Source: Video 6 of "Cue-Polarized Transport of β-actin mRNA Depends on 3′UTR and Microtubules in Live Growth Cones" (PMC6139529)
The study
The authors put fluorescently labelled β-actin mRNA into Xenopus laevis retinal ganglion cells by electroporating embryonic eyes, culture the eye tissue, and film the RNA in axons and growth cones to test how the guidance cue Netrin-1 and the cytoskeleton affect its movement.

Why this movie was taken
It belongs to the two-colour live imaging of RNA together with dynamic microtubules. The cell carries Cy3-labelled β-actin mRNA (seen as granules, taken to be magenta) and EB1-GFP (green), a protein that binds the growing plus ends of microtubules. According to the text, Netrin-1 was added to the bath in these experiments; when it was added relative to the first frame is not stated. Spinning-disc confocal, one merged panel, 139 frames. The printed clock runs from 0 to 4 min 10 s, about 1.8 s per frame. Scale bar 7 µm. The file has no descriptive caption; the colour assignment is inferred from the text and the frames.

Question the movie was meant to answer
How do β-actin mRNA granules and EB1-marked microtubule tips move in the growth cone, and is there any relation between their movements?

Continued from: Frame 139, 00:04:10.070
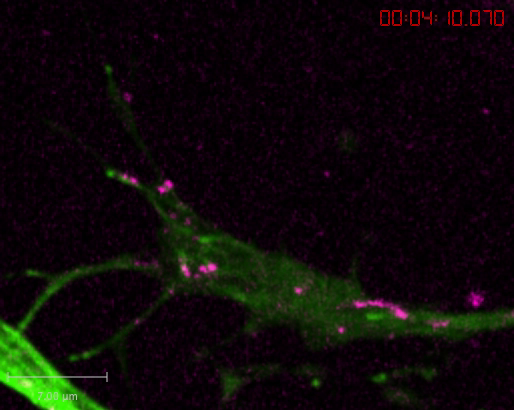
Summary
The growth cone combines steady microtubule growth with intermittent RNA delivery. EB1-marked plus ends mostly grow at 0.15-0.3 µm/s, pause and reappear, probing the processes and borders. β-actin mRNA granules park for seconds, then run either way at about 0.4-1 µm/s or faster, probably carried by kinesin and dynein on existing microtubules.

Granules enter from the shaft by 0:39, and a large one runs back from the neck from about 1:04 and leaves by 1:21. From about 0:25 to 1:30 the microtubules of one upper process buckle into a loop and withdraw, while the faint outline of the process stays out. RNA there clusters, splits and spreads along both upper processes by 1:53. From 2:02 to 2:37 granules there drift back as plus ends advance. By 3:06 a plus end has regrown far along the standing process and a granule has jumped outward. Outer EB1 signals dip near 3:09, probably largely through focus. Growth and two-way RNA movement continue to 4:10, when EB1 lies closer in along that process than at 3:15.

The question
The movie answers this partly. Plus ends grow fairly steadily, whereas granules run, pause, drift and reverse, so their movements are largely independent. Plus ends pass nearly stationary granules (1:14-1:28), and EB1 advances while a granule drifts back (2:22-2:38) or runs back (3:49-3:58). Apparent joint movements occur at 1:42-1:53, 3:15-3:35 and 3:47-3:52, but each ends in separation. Both travel the same narrow processes, which suggests shared tracks rather than lasting tip attachment. Stable microtubules are not specifically labelled, fast granules can be mislinked at 1.8 s per frame, and chance encounters were not measured. The recording breaks for 5 s at 1:07, after which RNA-channel background and spot brightness jump, so RNA intensities cannot be compared across it. It might mark an addition to the bath, but nothing shows this. Brief coupling and any Netrin-1 effect remain unresolved.

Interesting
1. Some EB1 streaks move toward the cell body (about 0:53-1:14 in the loop, 3:35-3:49 in the shaft, 3:49-4:05 at the upper base). The shaft one is a clear comet with its head leading, so at least one microtubule there points backward; elsewhere microtubules may simply fold back. Transport direction is therefore an imperfect guide to motor type. Confidence is high for the shaft, moderate otherwise. Faster EB1 imaging with labelled tubulin would test this.

2. Granules drift back at 0.07-0.12 µm/s while neighbouring EB1 advances or holds position (2:02-2:38, 3:10-3:15, 3:52-4:10). They may be coupled to actin flow, which could oppose delivery. The drift is clear, its cause less so. Imaging actin flow with the RNA and slowing it with blebbistatin would test this.

3. Microtubules withdraw 5-6 µm from an upper process by 1:30 and regrow beyond their starting point by 3:06, although its thin outline persists throughout. Process and microtubules may thus be controlled separately, letting a standing process lose and regain its RNA track. Confidence is good for the persistence, low for the function. Labelling membrane, actin and tubulin together would test this.

4. RNA signal gathers, splits and stretches, as in the loop (1:02-1:42) and the roughly 4 µm shaft streak at 4:10. Granules may exchange or release RNA, but overlap, motion during exposure, focus and the brightness step at 1:12 could mimic this. Confidence is low. Fast volumetric imaging of differently labelled RNA pools would test it.

